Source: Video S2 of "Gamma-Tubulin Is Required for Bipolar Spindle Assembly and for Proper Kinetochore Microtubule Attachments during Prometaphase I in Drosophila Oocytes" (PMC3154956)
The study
The authors examine living and fixed Drosophila melanogaster oocytes carrying mutations in γtub37C, the gene for the germline γ-tubulin, to test what this protein does in female meiosis I, where the spindle has no centrosomes.

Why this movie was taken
It is part of the live imaging of γtub37C[P162L] mutant oocytes (a missense mutation, proline to leucine at amino acid 162). It shows one living oocyte, dissected at approximately stage 13 from a 2–3 day-old, well-fed female, placed in halocarbon oil and injected with two dyes. OliGreen (yellow) labels DNA; rhodamine-conjugated tubulin (blue) labels microtubules. Single panel; each frame is a confocal projection of a 10-plane Z stack at 1 µm steps. The methods give about 45 s between stacks; the printed clock runs from 0.00 to 86.97 min. Scale bar 5 µm. The paper does not identify the round blue bodies outside the dark area. A wild-type oocyte is shown in a separate movie.

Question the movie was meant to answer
How do the microtubules and chromosomes of this mutant oocyte behave over time during meiosis I?

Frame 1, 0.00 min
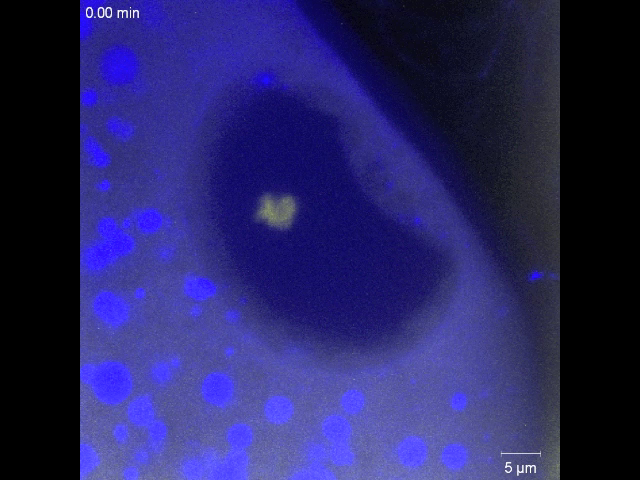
This is a Drosophila oocyte near stage 13, still in prophase of meiosis I. Its large nucleus, the germinal vesicle, lies just beneath the cell surface, and the oocyte chromosomes are gathered inside it in one compact mass, the karyosome. In wild-type oocytes, the nuclear envelope breaks down, cytoplasmic tubulin reaches the chromosomes, and microtubules assemble around them. Motors and crosslinkers then bundle and taper these microtubules into a bipolar spindle without centrosomes, and the oocyte arrests in metaphase I with chiasmate bivalents balanced between the poles. γ-Tubulin nucleates microtubules in ring complexes, and γTub37C is the germline form, so the P162L mutant tests whether spindle assembly and chromosome alignment need it here.

At present the nuclear envelope still appears to be a working barrier. The diffuse OliGreen background of the cytoplasm is almost absent from the nucleus, and rhodamine-tubulin signal there is only about half the cytoplasmic level. The nucleus measures roughly 20 by 35 µm and is indented on its cortical side. OliGreen marks a single, slightly lobed karyosome about 5 µm wide, placed off-centre, with no microtubules around it. Spindle assembly has therefore not begun, and the mutation has not prevented a compact karyosome. The round bodies in the cytoplasm are probably yolk or other storage granules that take up or emit signal, rather than microtubule structures.

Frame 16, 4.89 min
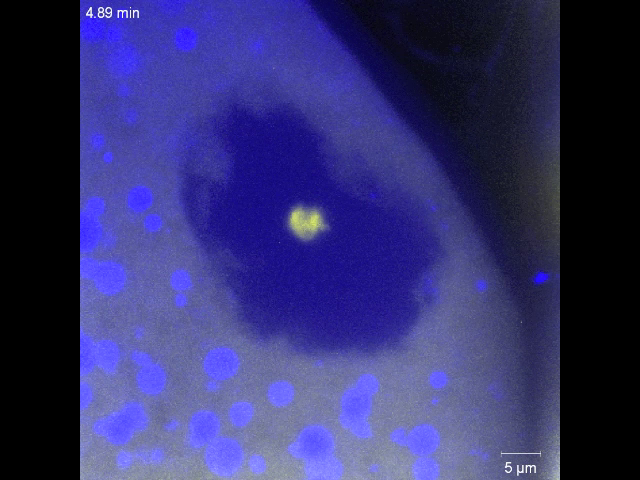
The oocyte is now entering germinal vesicle breakdown, the step that ends prophase arrest. The nuclear boundary, smooth at first, begins to buckle by about 2.6 min and is scalloped around most of its edge by 4 min, with tongues of cytoplasm carrying the diffuse OliGreen background pushing inward, most clearly on the side away from the cortex. In other cells, Cdk1 phosphorylates lamins and nuclear pore proteins at this stage, so the envelope is probably losing its stiffness and folding.

Rhodamine-tubulin is already leaking through this folding envelope. Its signal rises evenly in all parts of the nucleus, from about half the cytoplasmic level at the start to about 0.7 by 4.9 min, although a restart of imaging between 2.6 and 4 min brightened the whole picture. Free dimers should diffuse across this distance within a minute or so, so the envelope, or membrane left from it, probably still slows them. The OliGreen background is still shut out. The karyosome stays compact and has drifted a few micrometres toward the nuclear centre, with no microtubules around it. The P162L mutant has thus started breakdown, but spindle assembly has not yet been tested.

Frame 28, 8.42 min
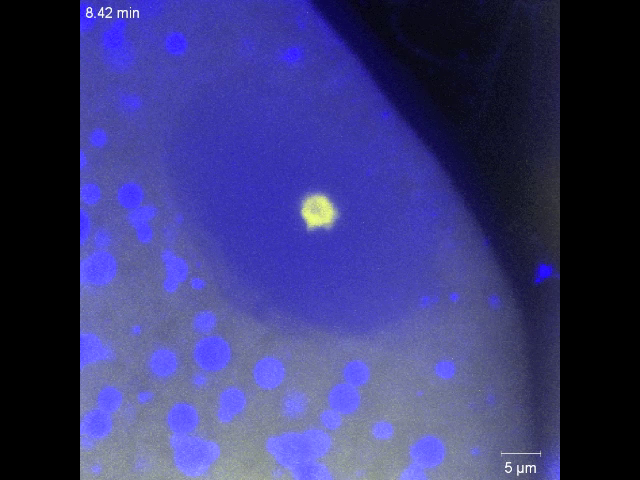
The nuclear barrier to tubulin now fails completely, well before the barrier to larger cytoplasmic contents. Rhodamine-tubulin reaches about 0.8 of the cytoplasmic level by 5.8 min, matches the cytoplasm by 7.5 min, and is slightly above it at 8.4 min. The rise is even across the nucleus and takes minutes, slower than free diffusion would need, which supports leakage through an increasingly permeable envelope. A small excess inside could arise because organelles that occupy cytoplasmic volume are still kept out, as reported for tubulin in C. elegans oocytes (PMC11222656), but here it is only about 5% and display scaling could produce it.

Over the same interval the scalloped folds and cortical indentation relax into a smooth oval, perhaps because tension on the envelope is released or fluid enters. The nucleus still stands out because the cytoplasm's diffuse OliGreen background has barely entered, reaching only about a third of its outside level at 8.4 min. This dye probably binds RNA-rich particles or mitochondria, which remnant membranes still hold back.

The P162L karyosome remains a single compact mass that displaces tubulin, with no microtubules visible around it. Tubulin has only just arrived, so this is not yet evidence of an assembly defect.

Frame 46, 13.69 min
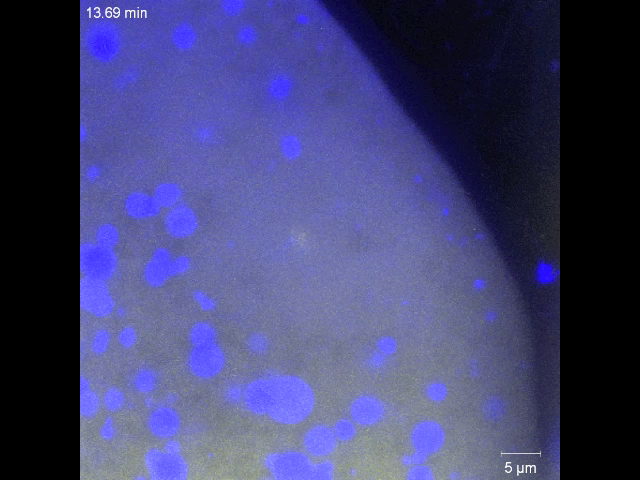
Germinal vesicle breakdown now runs to completion, and nucleoplasm and cytoplasm become one compartment. With tubulin already even on both sides, the visible change is the entry of the diffuse OliGreen background: it reaches about half its cytoplasmic level in the former nucleus by 9.3 min, three-quarters by 11 min, and in the deeper part over nine-tenths by 13.7 min. The nuclear edge blurs as this happens and is essentially lost by about 11 min. A few storage granules micrometres wide now lie there too, too large to pass through leaky pores, so any remaining membrane has probably retracted or opened large gaps. Larger contents thus enter several minutes after tubulin.

The karyosome, no longer held inside a nucleus, shifts 5-6 µm away from the cortex and stays compact and bright until 11 min. Its OliGreen signal then drops sharply by 11.9 min to a small, faint patch and is almost gone by 12.8-13.7 min. Chromatin is unlikely to disperse that fast; the karyosome has probably moved above or below the imaged stack, since nearby granules stay sharp. Up to 11 min it shows no tubulin above the surroundings at its rim, but with the chromosomes largely out of view, later frames cannot show whether assembly has begun.

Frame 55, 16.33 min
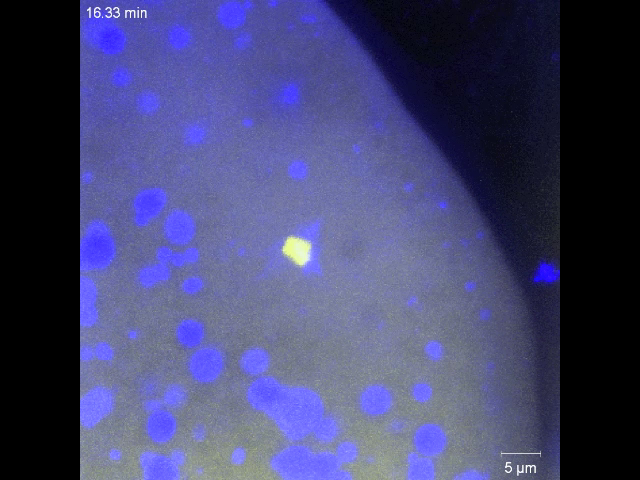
The P162L oocyte now has microtubules assembled against its chromosomes. The karyosome's OliGreen signal returns from a faint patch at 13.7 min to a bright, angular mass about 4 µm wide, supporting the earlier view that it had left the imaged stack rather than dispersed. By 15.45 min a rhodamine-tubulin projection extends from its cortical side. By 16.3 min that side carries two diverging, tapered points a few micrometres long, with fainter fibres reaching away from the cortex.

Assembly may have begun while the chromosomes were out of view, so its onset cannot be timed. Polymer concentrated here, with no separate asters visible, fits chromosome-directed assembly, and the tapering suggests that motors are already bundling microtubules. The mutation therefore does not abolish assembly, though residual γTub37C activity or other nucleation routes could account for this.

The array is not yet bipolar, but early wild-type arrays can also be disorganised. The chromosomes remain in one mass, whose angular outline may hint at microtubule forces.

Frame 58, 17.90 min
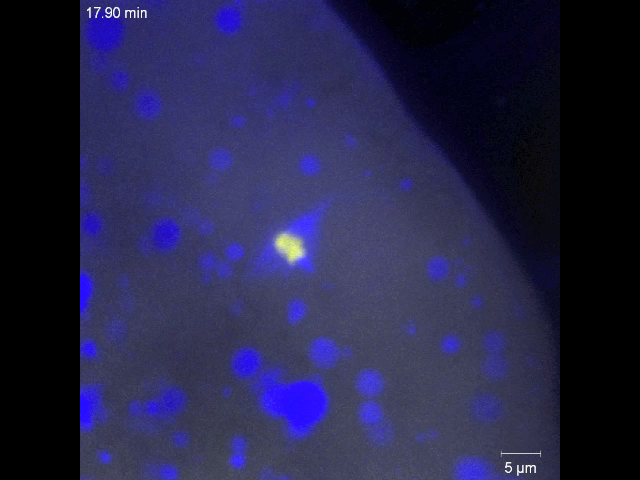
The P162L oocyte's microtubule array is growing and may be gaining a dominant axis. The longer cortical-side point now tapers to about 8 µm from the chromosomes, up from roughly 5 µm at 16.3 min, and the faint fibres on the opposite side have become a broader fan about 7 µm long. A short third point persists, so the array is still multipolar or only partly focused. Continued polymerisation around chromatin, with motors sliding and bundling the microtubules, would explain this. A refocus between stacks changed the granules in view and dimmed the cytoplasm, so some of the gain in length and contrast may be optical.

The karyosome, angular before, is now lobed and about 5 µm long, lying roughly across the two longer projections. The lobes may be bivalents or groups of them starting to be pulled individually, but they remain together. The mutant can therefore enlarge and taper its microtubule arrays; whether it can build two balanced poles is still open.

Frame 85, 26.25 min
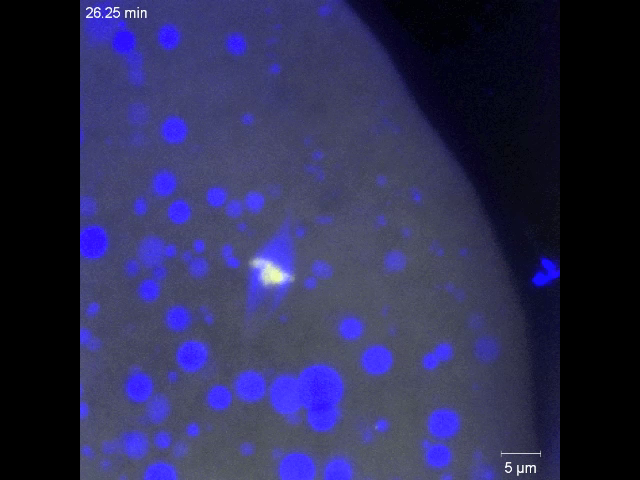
The P162L oocyte organises its array into a bipolar spindle within a few minutes, which answers the question left open at 17.9 min. By 19.7-20.5 min the short third point has merged into the array or been lost, and two tapered poles flank the chromosomes, about 16 µm from tip to tip. Crosslinkers and sliding motors probably gathered stray bundles onto one axis. The half away from the cortex does not keep its focus: it is blunt at 21.4 min and by 26.3 min is split into two faint bundles, while the cortical-side half stays well tapered. Between 22 and 25 min the structure fades as a whole, most of which was probably loss of focus, because a refocus before 26.3 min restores it. The spindle axis also swings about 15° to lie closer to parallel with the cortex.

The chromosomes, lobed before, now stretch about 6 µm across the spindle equator, with a thin arm reaching the spindle edge on one side and a shorter point on the other. Microtubules are probably pulling or pushing individual bivalents unevenly, though wild-type prometaphase chromosomes also move. The loss of focus means this spreading cannot be timed closely.

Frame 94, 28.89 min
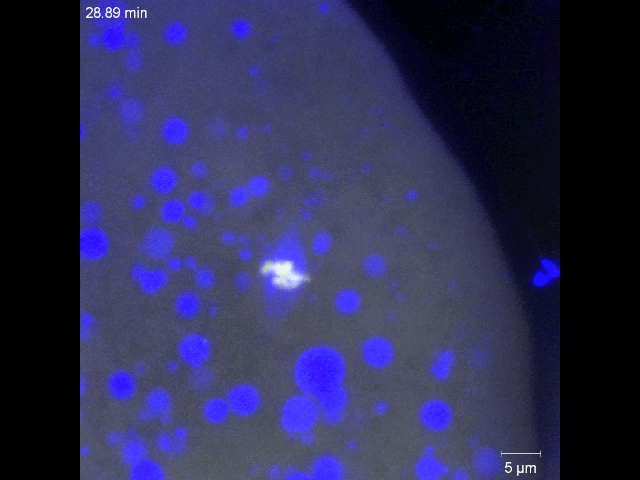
The P162L oocyte keeps its bipolar spindle while its chromosomes continue to shift within it. The two microtubule halves still flank the chromosomes, with a tip-to-tip length of about 14–15 µm. That suggests that microtubule growth, loss and motor sliding are now roughly balanced. The half farther from the cortex, previously split into faint bundles, now looks more like a single taper, perhaps through further crosslinking, though it is dim and a slight tilt could hide the split.

The chromosomes become bulkier and more rounded by 28 min, then form an irregular, lobed row about 6 µm across the equator by 28.9 min. Clefts now divide the central mass, while the arm and the opposite point still reach the spindle edges. This supports the idea that bivalents or groups of them are moving partly independently, probably under uneven microtubule forces, although the stronger OliGreen signal may also reveal clefts that were out of focus. No set of chromosomes has travelled to a pole, so there is no sign of anaphase.

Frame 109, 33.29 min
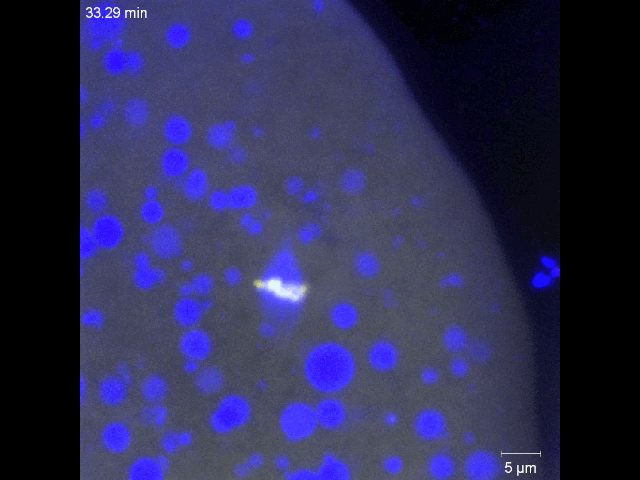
The P162L oocyte's chromosomes flatten into a plate-like band across the spindle equator, consistent with bivalents coming under more balanced forces toward the two poles. Until about 30.7 min they form a cleft, lobed mass nearly 4 µm deep along the spindle axis. By 31.5 min this has narrowed to about 2-2.5 µm, and the band, 6-7 µm across, persists to 33.3 min. Microtubule sliding and pulling probably drew the lobes into line, although a rotation of the mass within the spindle could make it look thinner.

The band still reaches the spindle edges, and one small tip projects just beyond the tubulin signal. That displacement is sideways rather than poleward, so it is not segregation; which chromosome it is cannot be told.

The spindle remains bipolar and about 12-14 µm long. Its cortical-side half stays well tapered, but the other half is again a dim, broad fan, so the single taper suggested at 28.9 min was not a lasting gain in pole focus.

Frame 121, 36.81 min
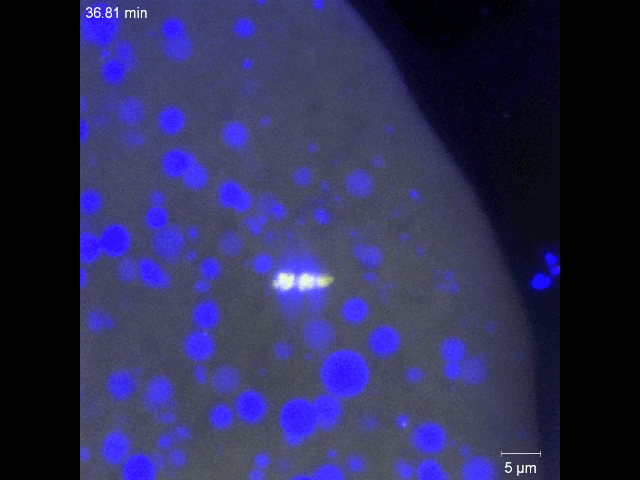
The P162L oocyte's chromosomes are resolving into separate groups along the equator, while its microtubules lose some of their shared focus. The band, stepped at 33-34 min, straightens by 35 min and the tip that projected sideways is drawn into line; by 36.8 min two rounded lumps and a tapered third at the opposite end form a row about 7.5 µm long. Alignment is therefore good along the spindle axis, but the groups are spreading across it, and none has moved poleward.

In the half farther from the cortex, two bundles about 3 µm apart run from the lumps with a gap between them from about 34 min. Each group of bivalents is probably attached to its own bundle, with too little crosslinking to gather them at one pole, which could let the groups drift apart. The cortical-side half, a clear taper until 35 min, is shorter and more diffuse by 36.8 min. It may have lost polymer or pole focus, but a tilt out of the imaged stack could also explain this.

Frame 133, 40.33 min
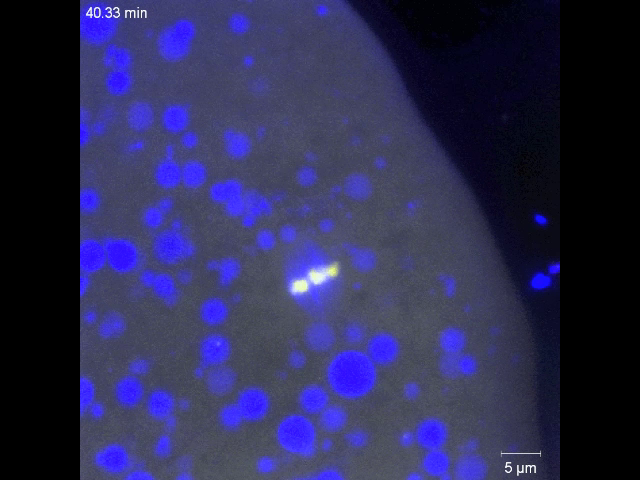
The P162L oocyte's spindle turns as a unit and its microtubules regain some common focus, so the splitting seen at 36.8 min did not progress. The chromosome row swings by about 25°, mostly between 37 and 39.5 min, with its cortex-nearer end moving toward the cortical-side half. The spindle axis tilts the same way, perhaps less. Nearby granules drift without a shared rotation, so unequal microtubule forces or very local flow probably turn the spindle.

In the half farther from the cortex, the two bundles now converge into one broad, dim taper, suggesting that crosslinkers or motors can still gather them, if only loosely. The cortical-side half stays diffuse, and the spindle spans about 10 µm, shorter than before, although a tilt in depth could contribute.

Three chromosome groups persist in a row of about 7 µm, with spacing little changed. This weakens the earlier idea that they were drifting apart. None moves to a pole, so anaphase has not begun.

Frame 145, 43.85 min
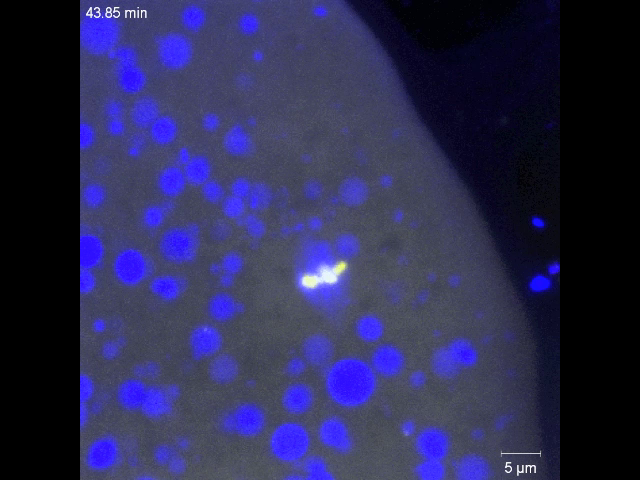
The P162L oocyte's spindle has stopped turning and holds its loose bipolar form, while its chromosomes rearrange within the row. The row keeps nearly the same tilt and spans about 6.5 µm. Its two inner groups, clearly separated at 40.3 min, sit closer from about 42 min and are joined by a narrow bridge of OliGreen signal at 43.9 min. This further weakens the idea that the groups are drifting apart.

The cortex-nearer group changes most, from a rounded lump at 43 min to a slender finger about 2 µm long, angled toward the cortical-side half. It carries little overlapping rhodamine-tubulin, so it probably lies at the spindle edge, where uneven pulling could stretch or swing a bivalent. A rotation in depth could look similar, and the finger remains attached, so this is not anaphase.

The half farther from the cortex stays a broad, dim taper. Granules beside the cortical-side half obscure its tip, so focus there cannot be judged.

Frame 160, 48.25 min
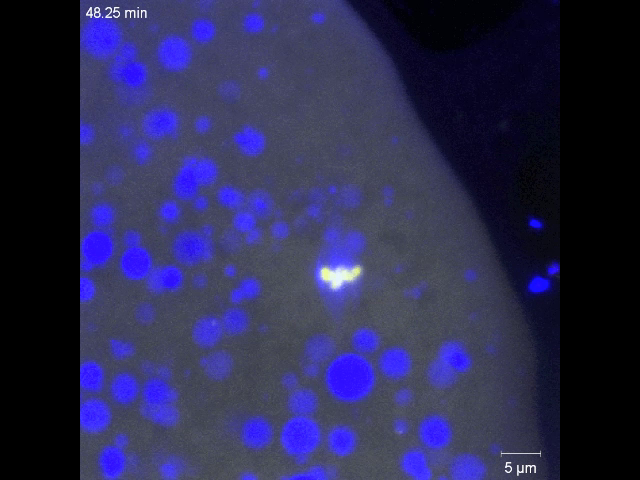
The P162L oocyte's spindle swings back, largely undoing the turn seen at 37-39.5 min, while its chromosomes pack together. The chromosome row loses its roughly 20° tilt, mostly by 45.6 min, and the half farther from the cortex swings with it, so chromosomes and microtubules remain mechanically coupled. The spindle also shifts nearly 2 µm toward the cortex. Some granules deeper in the cytoplasm move the same way but the large one nearby hardly does, so local flow may contribute.

The gap between the inner groups briefly reopens at 44.7 min, then closes by 46.5 min. The slender finger is drawn back into line, and the row shortens to about 5.5 µm. Its centre now bulges about 1 µm toward the farther half, probably because bivalents there are pulled unequally, though rotation in depth could expose a hidden lobe. The bulge stays attached, so this is not anaphase.

That farther half now narrows to a clearer single taper, suggesting that motors and crosslinkers can still gather its microtubules, though earlier focusing did not last.

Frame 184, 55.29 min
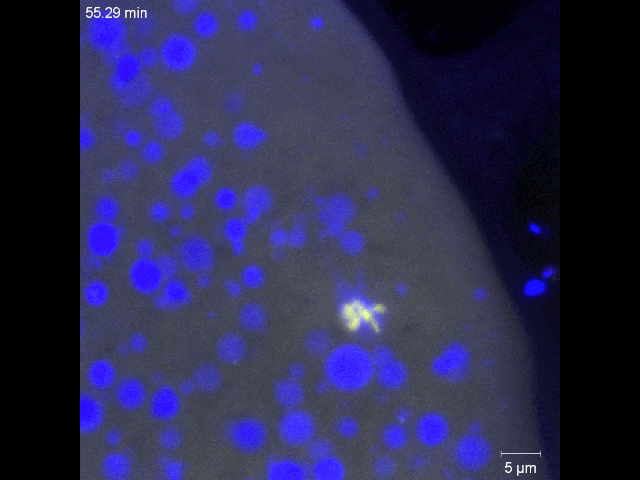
The P162L oocyte's spindle becomes lopsided as its chromosomes move within it and lose their equatorial alignment. The row stays compact until about 50 min, then opens from 51.8 min. By 53.5 min, parallel bars lie along the spindle axis, and by 55.3 min they form an irregular cluster about 4 µm deep with rod-like projections at different angles, one held for a time by only a thin bridge. These are probably bivalents or chromosome arms pulled unequally; some may merely have become resolvable as the cluster rotated. They share no poleward movement, so this is not organised anaphase.

The chromosomes also travel 5-6 µm, largely along the oocyte surface and toward the spindle half earlier called farther from the cortex, while neighbouring granules shift only about 1 µm, so bulk flow alone is unlikely. The pole behind them lags, so the trailing half stretches from about 7 to 9 µm and stays tapered, thinning to a faint strand at its tip. The leading half shortens to about 4 µm and ends bluntly beside a large granule, so the focus it gained at 48.3 min did not last. The spindle axis meanwhile turns about 20°. Rhodamine-tubulin dims by roughly a quarter until 52.7 min and then holds, so the array weakens only partly. Unequal microtubule forces between the two halves probably displace the chromosomes, although tilt could exaggerate the asymmetry.

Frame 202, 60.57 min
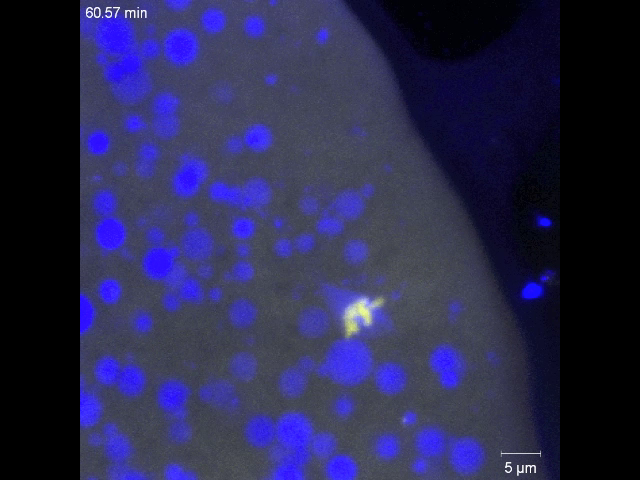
The P162L oocyte's whole spindle now turns, carrying the chromosomes with it as they return toward an equator. The spindle axis swings about 30° more, from close to parallel with the cortex at 55 min to well off it by 60 min, so the tapered trailing half, once the cortical-side one, now points away from the cortex into the cytoplasm. The chromosome row turns about 40° in the same sense and ends roughly perpendicular to the axis. Nearby granules drift 1 µm or less, so unequal microtubule forces or very local flow are more likely than bulk flow.

The chromosomes stop travelling and stay beside the large granule. Until about 57 min they remain a cluster of rods at different angles. By 58.8 min the cluster has become an oblique, uneven row, about 6-7 µm long by 60.6 min, with a rod still projecting at its cortex-nearer end. Opposing forces have probably been rebalanced on the bivalents, although rotation in depth could also present a flatter view.

Both halves persist throughout. The trailing one tapers to a point about 7 µm from the chromosomes, and the other stays short, broad and unfocused. The row's clefts and lobes show imperfect alignment. No chromosome set moves to a pole, so anaphase has not begun.

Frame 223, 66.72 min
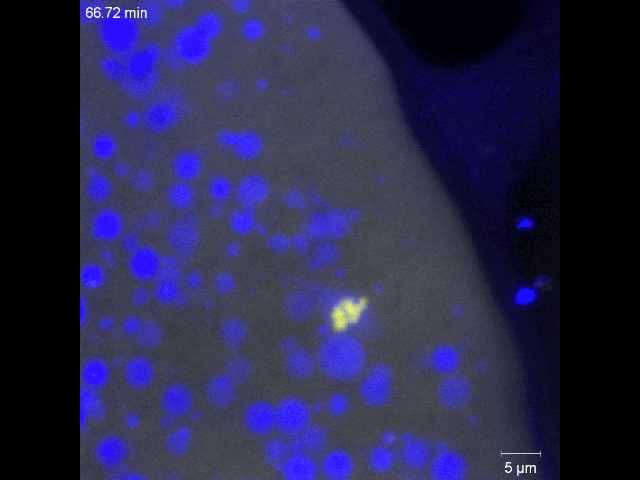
The P162L oocyte draws its chromosomes into a tighter group inside a spindle that keeps one focused and one blunt pole. The rod projecting from the cortex-nearer end shortens in steps and is nearly level with the mass by about 65 min. By 66.7 min the oblique row has shortened by about 1 µm and its clefts have partly filled, though a short stub and lobes remain. Bivalents are probably being brought back by opposing microtubule forces, although rotation in depth could also foreshorten the rod.

The turn seen before has paused: the row stays tilted by about 40° and the spindle axis with it. Rhodamine-tubulin still lies on both sides. The half pointing away from the cortex remains a taper about 8 µm long, while its signal beside the chromosomes drops modestly, by about a sixth; the other half stays short and broad, with little change. The array therefore loses a little polymer or tilts slightly, without collapsing, and its poles remain unequal.

The chromosomes move less than 2 µm, largely with neighbouring granules, so drift explains most of it. No set separates poleward, and anaphase has not begun.

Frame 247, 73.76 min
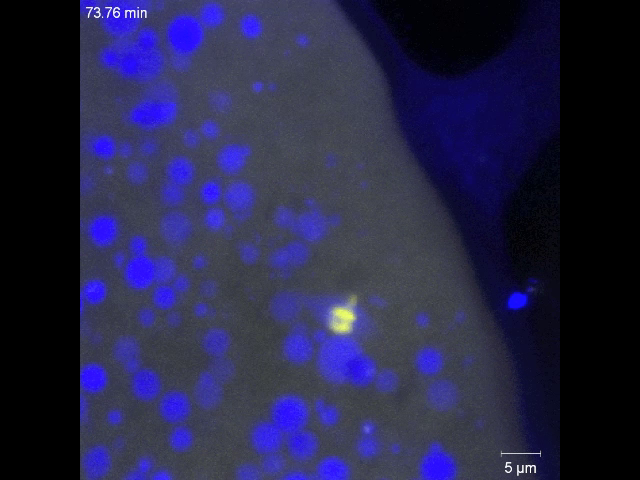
The P162L oocyte packs most of its chromosomes into a tighter block but does not keep one projection drawn in, so the regrouping seen at 66.7 min holds only in part. By about 70 min the oblique, lobed row begins to round up. By 73.8 min it is a block about 3.5 µm across, with two short bars joined around a cleft. A thin, dimmer finger stands out from its cortex-nearer end by 71-72 min and remains nearly 2 µm long. It is probably a bivalent or chromosome arm held less firmly than the rest, although rotation in depth could expose it and foreshorten the row.

A bipolar spindle persists around the block. The half pointing away from the cortex still tapers over 8-9 µm, sharply at 70-72 min, whereas the other half is short and rounded. From 71 min the spindle starts to turn again: the chromosomes and finger swing about 20° by 73.8 min, and the spindle axis follows in the same sense, so its tapered half points more directly away from the cortex. The finger points across the spindle and the bars separate mainly across its axis, which argues against anaphase. The roughly 1 µm displacement matches neighbouring granules and is mostly drift.

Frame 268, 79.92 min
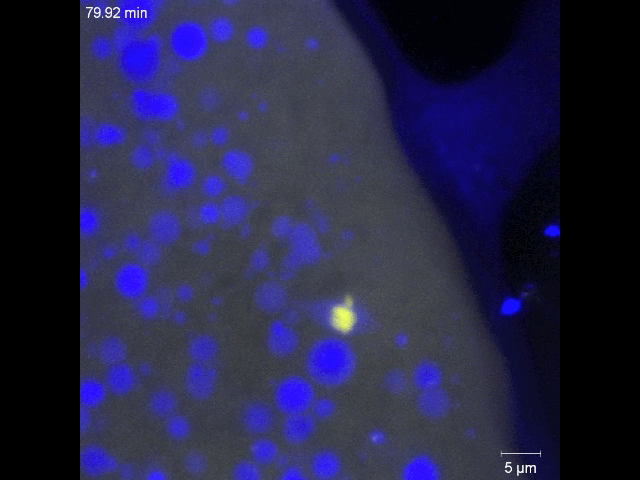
The P162L oocyte now gathers its main chromosome block more tightly while its bipolar spindle turns farther and slowly dims. The cleft between the two bars persists through about 76 min, then fills until the block is nearly continuous and about 3-3.5 µm across by 79.9 min. The bars' separation was therefore not the start of anaphase. Opposing microtubule forces probably press the bivalents together, although rotation in depth could hide the cleft.

The spindle axis swings another 10-15°, so that it now stands steeply to the cortex, some 50-60° from parallel. Rhodamine-tubulin tapers away from both sides of the block over at least 11 µm, with a granule overlapping the tip that faces away from the cortex. Both halves have been present all along; their signal beside the chromosomes falls slightly, by about a tenth, while the cytoplasmic level hardly changes. Motors and crosslinkers probably still hold the remaining microtubules together.

The finger stays attached throughout, ending as a stub about 1.5 µm long. This bivalent or arm thus remains outside the main group even as the rest compacts, so bipolarity has not brought complete alignment.

